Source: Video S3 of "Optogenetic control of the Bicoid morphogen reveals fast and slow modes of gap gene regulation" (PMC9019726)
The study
The authors fuse Bicoid to LEXY, a tag that sends it out of the nucleus in blue light and lets it return in the dark, and film transcription of gap genes in living Drosophila embryos that lack other head-to-tail patterning cues.

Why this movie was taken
To compare knirps MS2 reporters in which either the proximal or the distal enhancer is replaced by neutral sequence, in constant dark or constant blue light, with uniformly expressed mCherry-Bcd-LEXY. The frames are greyscale, apparently the MCP-mNeonGreen channel, in which bright foci mark sites of reporter transcription. Imaging was two-photon at 970 nm; spot analysis used projections of 8 planes 1.1 µm apart. The first and last frames each show a single view without genotype or light labels. Which condition each shows is unsure; several clips may follow one another, with the clock restarting. Printed clock 0.3 min (first frame) to 40.9 min (last); its zero is not stated. Scale bar 100 µm.

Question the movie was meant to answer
How does transcription from each reporter behave over time in each light condition?

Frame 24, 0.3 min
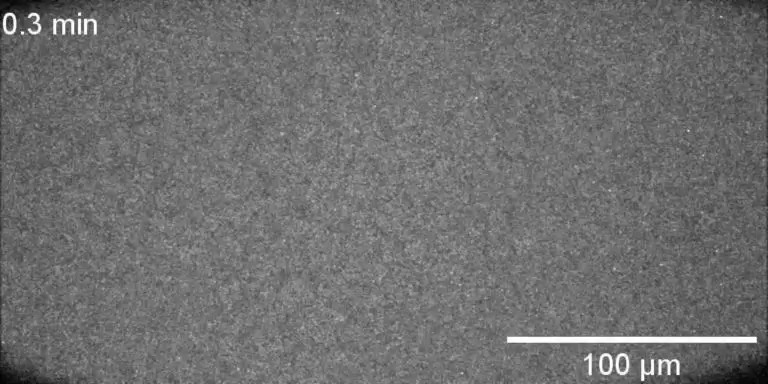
This is the surface of a living fly embryo, probably at the syncytial blastoderm stage, when thousands of nuclei share one cytoplasm and begin transcribing patterning genes. The opening card names the experiment: a *kni* delta proximal reporter, so one relying on its distal enhancer, under continuous blue light drawn as a stripe across mid-embryo. BNT most likely means the mothers lacked *bicoid*, *nanos* and *torso-like*, leaving uniform mCherry-Bcd-LEXY as the main head-to-tail input. Nuclei inside the stripe should export Bcd-LEXY, while unlit nuclei on either side keep it and serve as a dark comparison within the same embryo. As polymerases transcribe the reporter, MS2 stem-loops on the nascent RNA gather MCP-mNeonGreen into a focus at the gene.

At this moment the embryo shows no convincing reporter transcription: MCP-mNeonGreen is diffuse, and the few isolated specks cannot be told from noise. Nuclear outlines are not resolved either. The reporter may be silent because nuclei are in or just leaving mitosis, when transcription stops, or because the distal enhancer has too little activator. Silence on both sides of the drawn stripe edges means light alone does not explain it.

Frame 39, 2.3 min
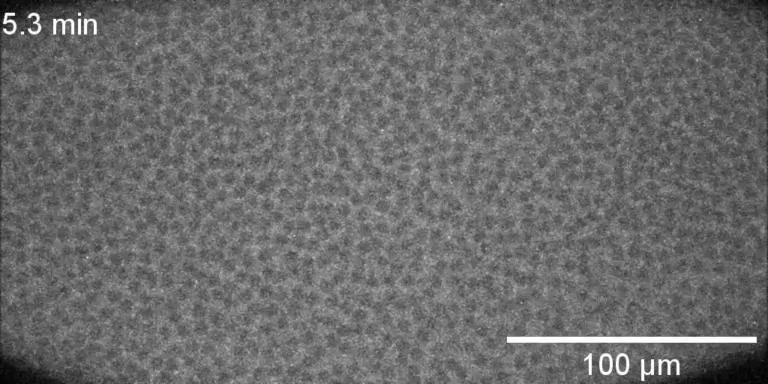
Nuclei are re-forming across the embryo, probably at the end of a syncytial mitosis. MCP-mNeonGreen stays evenly mixed through 3.6 min on the printed clock, then is faintly missing from small round patches at 4.6 min. By 5.3 min these form a dense array of dim nuclei in brighter cytoplasm. When the nuclear envelope breaks down in mitosis, the coat protein can spread everywhere; a rebuilt envelope would leave it mostly in the cytoplasm. The near-synchrony fits nuclei sharing one cytoplasm and cell-cycle machinery, whereas a focus shift is less likely to reveal the whole field this way. Spacing of roughly 7 µm suggests the start of cycle 14.

This favours mitosis as the reason for the earlier silence. The new nuclei still show no convincing reporter foci, but that says little yet about the distal enhancer or its response to light: transcription factors must re-enter, Bcd-LEXY probably only outside the lit stripe, and polymerases must start and transcribe the MS2 loops before a focus can appear.

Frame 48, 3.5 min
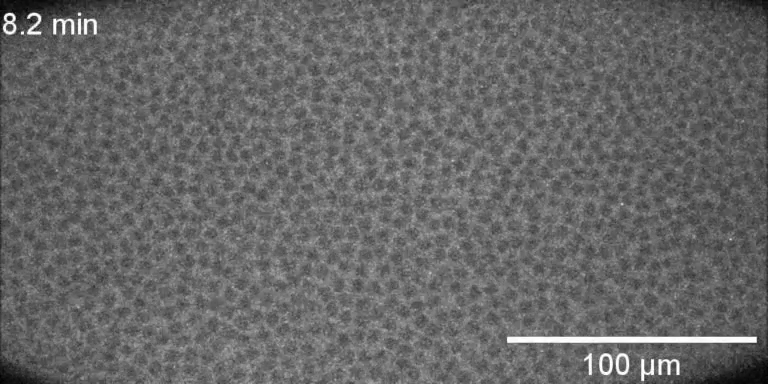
The embryo has settled into interphase, and the knirps reporter is still silent in nearly all nuclei. From 5.3 to 8.2 min on the printed clock, the nuclei keep their number and spacing and become only slightly more distinct. Their intact envelopes therefore still hold most MCP-mNeonGreen in the cytoplasm, and mitosis no longer explains the lack of foci.

The dim nuclei should make a bright focus easy to see, yet the few sharp specks are scattered, and none clearly persists in a nucleus from one time point to the next. They may be noise or weak, brief transcription.

The nuclei re-formed only about 3 to 4 min ago. In other fly embryos, reporters often need several minutes after mitosis to bind activators, load polymerase and build up MS2 RNA. The silence could thus be normal start-up delay, or the distal enhancer may be weak on its own. Mid-embryo and flanks are equally silent, so export of Bcd-LEXY in the lit stripe cannot be the whole reason. Continued silence over the next minutes would argue against delay alone.

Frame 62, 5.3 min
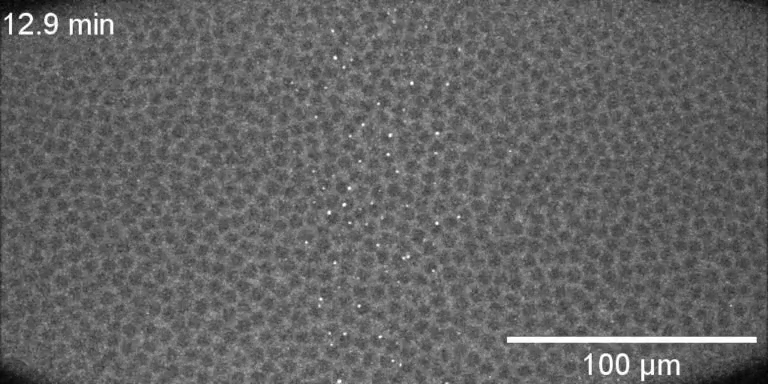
The knirps reporter has switched on, but only in a belt of nuclei around the middle of the embryo. The first persistent foci appear near one lateral edge at about 9.3–9.9 min on the printed clock. By 10.6 min they span the embryo's width, and by 12.9 min there are several dozen. Many brighten and stay in the same nucleus across successive time points, as expected when more polymerases load and more nascent MS2 RNA gathers MCP-mNeonGreen. Many belt nuclei are still silent, so activation is staggered rather than synchronous.

The wait of 4 to 5 min after nuclei re-formed fits a start-up delay. In the flanks, nuclei look equally clear yet stay almost silent, so poor visibility is unlikely to explain the belt, roughly 50–60 µm wide.

The belt lies where the card draws the light, and in the authors' companion movie of GFP-tagged Bcd-LEXY the same illumination empties nuclei in a stripe about 64 µm wide at this place in the view. The distal enhancer therefore fires where Bcd-LEXY should be exported and stays off where it should be nuclear. Bicoid thus seems to hold it off, probably indirectly: in another companion movie *hunchback* and *giant*, which encode gap repressors, are barely transcribed inside such a stripe. Bcd-LEXY is not imaged here, so its export is inferred.

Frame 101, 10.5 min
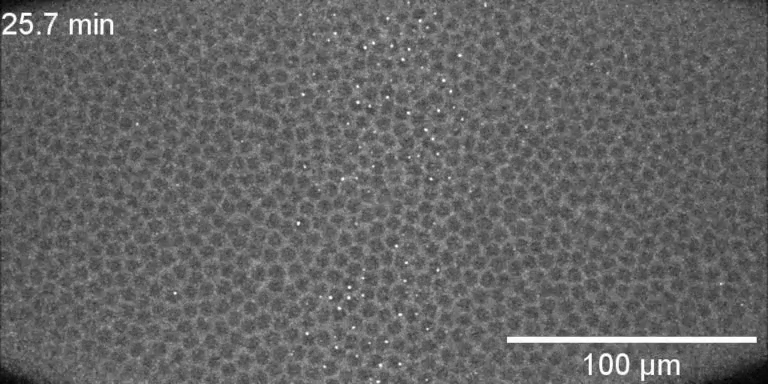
The knirps reporter has passed through a peak and is now losing output. Between 12.9 and 15.2 min on the printed clock, many silent nuclei inside the belt gained foci. Activity stays high through about 21.4 min, then falls at 23.8 and 25.7 min to about half the peak number of active nuclei, with the belt's middle stretch thinnest.

The belt reaches roughly 65–70 µm, close to the width of the lit stripe, and keeps its position, with only scattered foci in the flanks. The light therefore seems to set where the distal enhancer can work, while something else sets how strongly it works over time. The decline is probably a fall in polymerase loading as nascent transcripts finish and leave the gene. The light is constant and Bcd-LEXY should already be out of belt nuclei, so neither is an obvious cause; loss of another activator or accumulating gap repressors could be. Wild-type knirps output also falls about twofold later in cycle 14 (PMC4532966). Nuclei remain distinct, arguing against mitosis or gross defocus, though some loci could leave the imaged depth. About 20 min without division strengthens the cycle 14 assignment.

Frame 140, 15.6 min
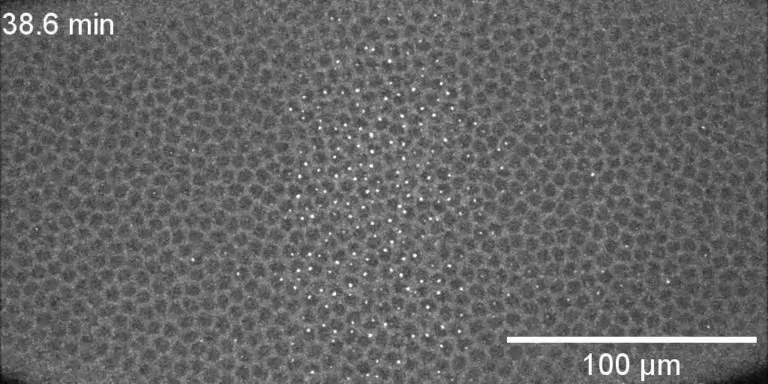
The knirps reporter has entered a second phase of transcription, slightly larger than the first, so the earlier decline was a temporary dip. Activity is still low at 27.7 min on the printed clock, and the belt's middle stretch is nearly empty. Foci return there by 30.0 min, then accumulate steadily. By 38.6 min most nuclei in the belt's core carry a bright focus, although the belt stays sparse toward one lateral edge. The belt then holds roughly 15% more active loci than at its first peak, with similar brightness per focus.

Nuclei have not divided for about 33 min, so each genome must be reloading polymerase within the same cycle 14 interphase. The belt stays in place and mostly 60–70 µm wide, with only scattered weak foci outside it, so the spatial limits hold while output within them is renewed.

The light is constant, and Bcd-LEXY should be out of nuclei in the lit belt throughout, so a change in Bicoid is not the obvious cause. Perhaps the distal enhancer now responds to later zygotic activators, or to loss of a repressor. Loci moving back into the imaged depth might contribute.

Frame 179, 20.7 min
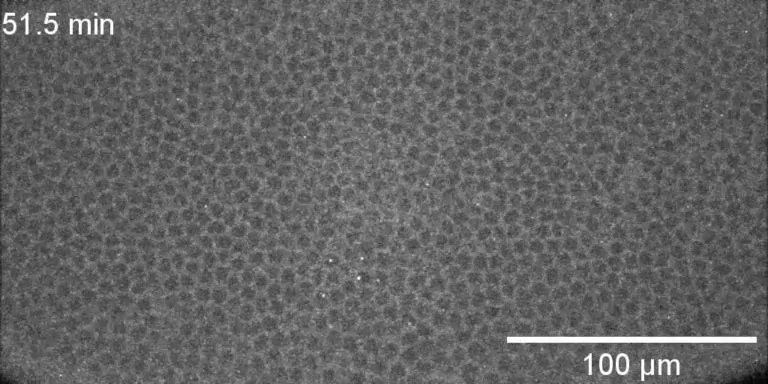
The knirps reporter is now switching off almost completely. Activity remains high at 40.9 min on the printed clock, when weak foci also extend sparsely into one flank. Foci then thin out throughout the belt, to several dozen by 44.9 min and only a handful by 51.5 min. Nuclei lose them gradually rather than together, suggesting that each locus stops loading polymerase at its own time and its last nascent MS2 RNAs then finish and leave.

The nuclei stay undivided, so mitosis is not the cause, and constant light makes a light-driven switch unlikely. About 46 min into the presumed cycle 14, wild-type embryos are completing cellularization, when many early enhancers lose activators or are repressed. A similar developmental loss is probable here. It need not silence all knirps input: in the authors' companion movie of the intact reporter under the same light, well over a hundred loci in the lit stripe are still active at this clock time, with nuclei re-forming at about the same time. The distal enhancer alone may therefore be what fails, though this compares single embryos. Nuclear outlines blur, especially in the belt, so loci shifting out of the imaged depth could exaggerate the decline.

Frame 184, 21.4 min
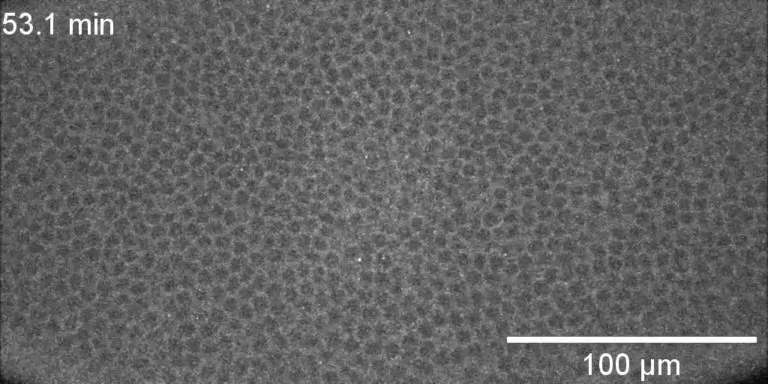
The knirps reporter has almost finished shutting off, as its last active loci fall silent one at a time. Of the four clearest foci at 51.5 min on the printed clock, all clustered toward one lateral edge of the belt, two fade by about 52.5 min. The brightest is only slightly weaker at 52.8 min and has almost gone at 53.1 min, leaving one strong focus. One neighbouring nucleus gains a weak focus at about 52.1 min that lasts to the end, so an occasional locus still reloads polymerase briefly.

Neighbouring nuclei lose signal at different moments despite sharing cytoplasm, so the final stop seems to be decided at each gene, probably as loading becomes rare and the remaining polymerases run off. The brightest focus vanishes in well under a minute, so a locus drifting out of depth could contribute. Nuclei around these last foci stay distinct, however, making gross defocus an unlikely cause there; the blurred belt centre is less certain. With no broad revival like the one after the first dip, and light still constant, developmental shutdown of the distal enhancer looks more likely, though its cause is unknown.

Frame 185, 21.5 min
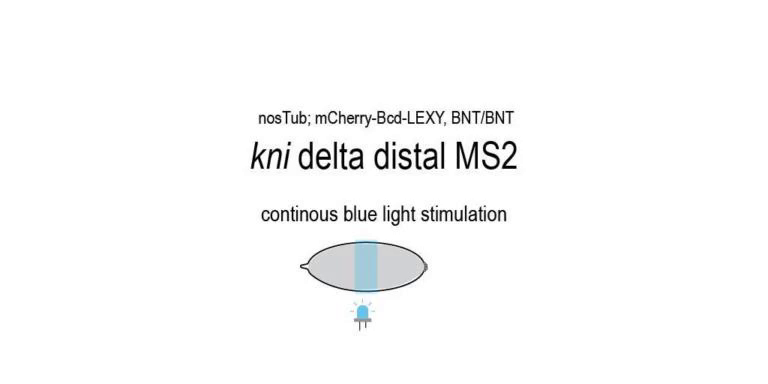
The embryo followed so far gives way here to a new experiment, so no further transcription is seen and the fate of the last knirps foci after 53.1 min on the printed clock is unknown. The card introduces the next clip: *kni* delta distal, a reporter lacking its distal enhancer and relying on the proximal one, under continuous blue light. It has the same form as the card that opened the delta-proximal clip, so each card names the clip that follows.

The drawing again places the light in a stripe across mid-embryo. Nuclei there should export Bcd-LEXY while those in the flanks keep it, so only the enhancer is meant to differ from the first embryo. The first embryo's belt coincided with the stripe, so the distal enhancer works best where nuclear Bicoid should be low, perhaps because a Bicoid-dependent repressor such as Hunchback or Giant is missing there. If the proximal enhancer obeys the same logic, a belt should appear again; if not, foci should ignore the stripe.

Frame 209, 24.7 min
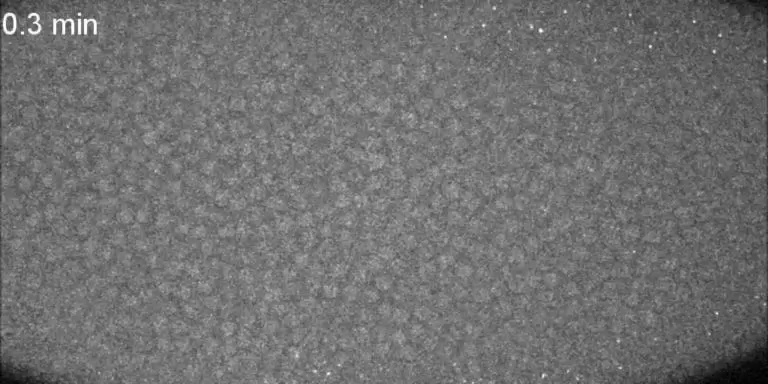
A second embryo now begins, and its nuclei are probably entering or in mitosis, with knirps transcription left only at the margins. The card makes this the delta-distal reporter, driven by its proximal enhancer, with continuous blue light at mid-embryo in the same BNT background, where Bcd-LEXY is the main head-to-tail input.

MCP-mNeonGreen is slightly concentrated in faint patches about 9 µm apart, the reverse of the dim interphase nuclei in the first embryo. With the envelope open, the coat protein could spread into the organelle-poor spindle region and look brighter there. Nuclei just before division are an alternative; nuclei reappearing dim would support mitosis.

About twenty sharp specks lie along the lateral edges and mainly toward one end, where the patches are faintest. They are probably active knirps loci in nuclei that have not yet shut down for mitosis, which would mean the proximal enhancer already works in the preceding cycle, at least outside the lit stripe. A single time point cannot exclude noise. The silence across mid-embryo says nothing yet about Bicoid export, because mitosis alone could cause it.

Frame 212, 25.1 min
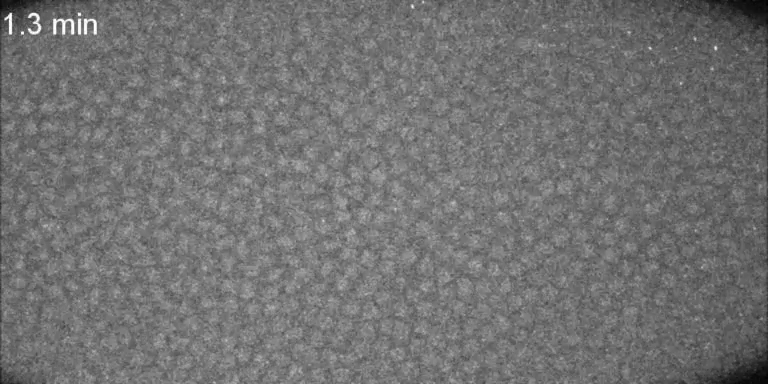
The second embryo's last active knirps loci are going out as mitosis spreads to them. About twenty foci at 0.3 min on the printed clock, most of them along one lateral edge toward one end, fall to about eight at 1.3 min. More than half of the first foci are still there at the next time point, some last through all four, and they shift together with the surrounding patches, so they are transcribing genes rather than noise. Over the same minute the bright MCP-mNeonGreen patches become crisper and extend toward that end, as expected if nuclei there open their envelopes last. The remaining foci lie where the patches are least developed.

This fits mitotic shutdown: condensing chromosomes stop polymerase loading and unfinished transcripts are lost, whatever the light does. No dim, round nuclei have re-formed, and the patches do not clearly split into pairs. The proximal enhancer was therefore active before this division at the end and edges of the field, but whether it was equally active inside the lit stripe cannot be told, because mitosis had already cleared that region.

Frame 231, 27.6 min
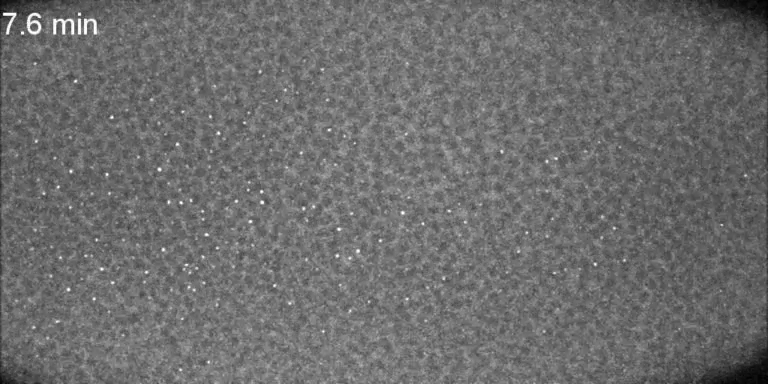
The second embryo finishes a wave of mitosis, and its knirps reporter switches on almost as soon as nuclei return. Between 1.3 and 4.3 min on the printed clock, the bright MCP-mNeonGreen patches disperse first toward one end of the embryo and last toward the other. Dim nuclei emerge faintly by 5.6 min, also at the leading end, and fill the field by 7.6 min. They are packed more closely than the earlier patches, supporting a division, probably into cycle 14. Such waves fit mitotic signals spreading through shared cytoplasm.

Several dozen foci appear by 6.6 min and about a hundred by 7.6 min, whereas the first embryo waited about 5 min. The reporter is therefore ready to load polymerase quickly, probably through its remaining proximal enhancer. Foci are densest where mitosis ended first but reach mid-embryo and sparsely beyond, with no narrow belt. Earlier mitotic exit could explain this bias, so it need not reflect light or Bcd-LEXY.

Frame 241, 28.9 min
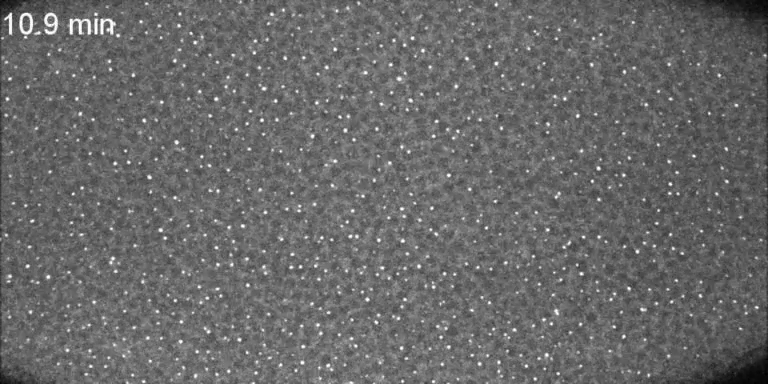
The knirps reporter has switched on across the whole visible embryo. From about a hundred foci at 7.6 min on the printed clock, activity spreads through mid-embryo and toward the end that left mitosis last, reaching several hundred foci by 9.9 min. Many loci stay lit and brighten in place as polymerases accumulate. Recruitment then slows through 10.9 min, leaving many nuclei still silent, so start-up varies from gene to gene.

Because the initial bias toward one end largely disappears, it was mainly a difference in mitotic exit or start-up time rather than a lasting difference in Bicoid input.

The proximal enhancer is active both in the lit stripe, where Bcd-LEXY should be exported, and in the unlit flanks, where it should stay nuclear. No edge marks the stripe, although the first embryo's distal enhancer fired only there. The proximal enhancer therefore probably neither needs nuclear Bicoid at this stage nor is held off by it. A widespread activator such as Zelda could drive it everywhere. Bcd-LEXY is not imaged here, so export in this embryo is assumed from the card.

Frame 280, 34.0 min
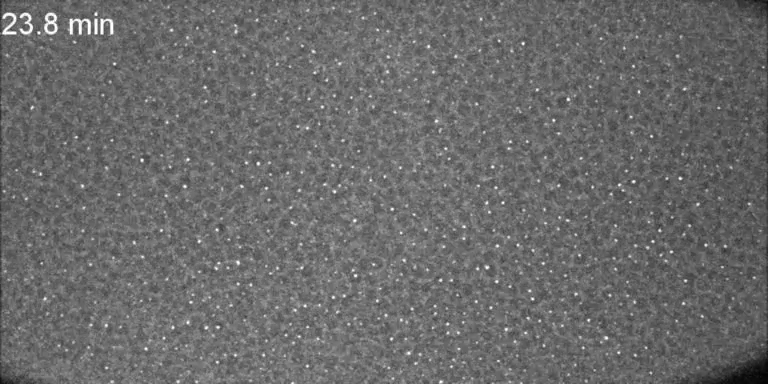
The knirps reporter passes through an embryo-wide peak and then loses output. Silent nuclei keep gaining foci until about 13 min on the printed clock, and activity remains high at 15.2 min. From 17.5 min foci dim, and by 23.8 min about half remain and they are weaker, probably because loci load fewer polymerases while earlier nascent MS2 RNAs finish and leave.

Rise and decline run alike inside the lit stripe and in the unlit flanks, and no mid-embryo belt emerges. At the peak foci are only slightly denser at mid-embryo, by about 1.3-fold and without a sharp edge, which better visibility there could explain. The proximal enhancer's pulse thus hardly depends on local Bcd-LEXY export, and with continuous light a light switch is an unlikely cause of the decline. Loss of an early activator such as Zelda, or accumulating gap repressors, is plausible. More foci survive toward one lateral edge. Nuclei remain undivided and mostly visible, arguing against mitosis; bleaching or depth changes could exaggerate the dimming.

The first embryo also dipped roughly 20 min after mitosis before reviving, so this need not be final shutdown.

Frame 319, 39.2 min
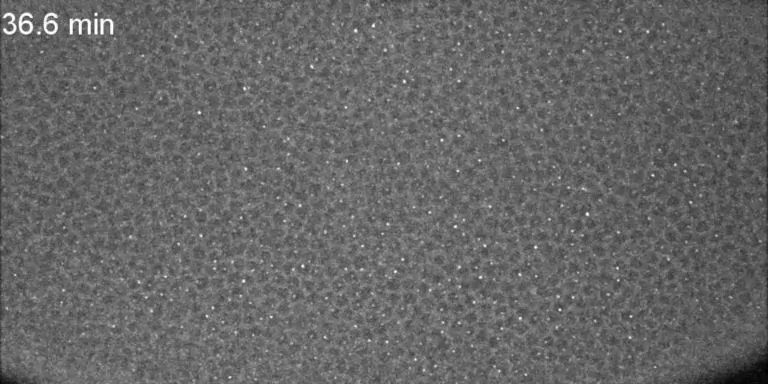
The second embryo's knirps reporter keeps running down and shows no second phase of transcription. Between 23.8 and about 30 min on the printed clock, foci become fewer and dimmer across the field. The loss then slows, leaving scattered weak foci through 36.6 min, mostly toward one lateral edge and sparsest at one end. Individual loci probably reload polymerase less often, so fewer nuclei carry enough nascent MS2 RNA to show a focus.

Nuclei remain undivided, and their outlines become clearer as foci fade, so mitosis or gross defocus is unlikely to explain the loss; bleaching could contribute.

The first embryo, at a similar time after nuclei re-formed, was reviving strongly in its lit mid-embryo belt. Here foci thin out in lit and unlit nuclei alike. With only the proximal enhancer, the reporter gives an early, widespread burst and little late output at any Bicoid level. The late phase confined to the lit stripe therefore probably comes from the distal enhancer, as the first clip showed with that enhancer alone, though one embryo per reporter is a thin basis.

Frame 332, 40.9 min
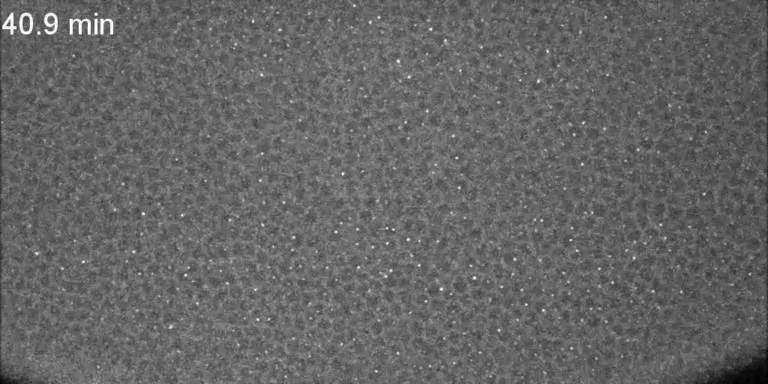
The second embryo's knirps reporter holds at a low, scattered output, neither reviving nor shutting off completely before the clip ends. From 36.6 to 40.9 min on the printed clock, foci remain weak and denser toward one lateral edge, and changes in their number are no larger than flicker. Some loci stay lit across successive time points while others come and go, so a minority of genes probably still load polymerase in short, sparse bursts. Brief foci could also be lost in noise.

Nuclei remain undivided about 35 min after re-forming, so cycle 14 continues. At a comparable age, the first embryo's belt was near its late peak; here no belt forms.

With the lit stripe and unlit flanks in the same view, the proximal enhancer gives an early, widespread pulse and then only residual activity in both. It is therefore largely indifferent to Bcd-LEXY export, and the light response seen in the first embryo depends mainly on the distal enhancer. The recording ends before the age of the first embryo's final shutdown, so this reporter's end state is unseen.

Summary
In the *Drosophila* syncytial blastoderm, nuclei divide in shared cytoplasm. Once they re-form, activators and gap repressors together set whether knirps loads polymerase. Nascent MS2 RNA gathers MCP-mNeonGreen into a focus.

The movie joins two embryos, each introduced by a card, and times here are printed clocks. Both get continuous blue light drawn as a mid-embryo stripe, so lit and unlit nuclei share each view. The first carries *kni* delta proximal and relies on the distal enhancer. Nuclei re-form by 5.3 min, probably entering cycle 14. Transcription starts near 9.5 min in a fixed belt about 65–70 µm wide, peaks near 20 min, falls to about half at 25–29 min, revives to a slightly larger peak near 38.6 min, and is almost gone by 53.1 min.

The second carries *kni* delta distal and relies on the proximal enhancer. A few loci at its margins are still active when the clip begins and go out by about 2.3 min as a mitotic wave reaches them. New foci appear by 6.6 min, spread across lit and unlit nuclei alike, peak around 13–15 min and decline to weak, scattered output by about 30 min, which lasts until 40.9 min.

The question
The movie largely answers this for lit against unlit regions of one embryo. The distal enhancer is active almost only in the lit stripe, in two waves (peaks near 20 and 38.6 min), and stays nearly silent in the unlit flanks. The proximal enhancer gives one early pulse everywhere, with no step at the stripe edges and at most a 1.3-fold smooth excess at mid-embryo. The light response of knirps therefore lies mainly in the distal enhancer, and nuclear Bicoid acts on it, directly or indirectly, to keep it off. The authors' companion movie of the intact reporter fits a sum of the two: foci begin in the lit stripe and later fill the flanks. Limits are one embryo per reporter, no whole-embryo dark clip, and no image of Bcd-LEXY here; its export is inferred from a companion movie in which the same light empties nuclei in a stripe about 64 µm wide.

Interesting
1. Exporting Bicoid turns the distal enhancer on, so Bicoid probably acts through a repressor. In a companion movie *hunchback* and *giant* transcription is missing from the same lit stripe, which makes either product a candidate; direct repression by Bicoid is not excluded. Removing Hunchback or Giant, or mutating their sites in the distal enhancer, should let the flanks fire in the dark.

2. The distal enhancer transcribes in two phases without an intervening division. Early activators may hand over to later regulators, or a repressor may be lost. I am fairly sure of the dip and revival, not of the cause. Replicate embryos tracked nucleus by nucleus, with depth correction, would test it.

3. The proximal enhancer starts within about a minute of its nuclei becoming visible, against 4 to 5 min for the distal one, and was already active at the margins before the division. It may be primed early, perhaps by Zelda or by memory through mitosis. Confidence is moderate, because faint nuclei blur the timing. A histone marker, several embryos per genotype and mutated Zelda sites would test it.

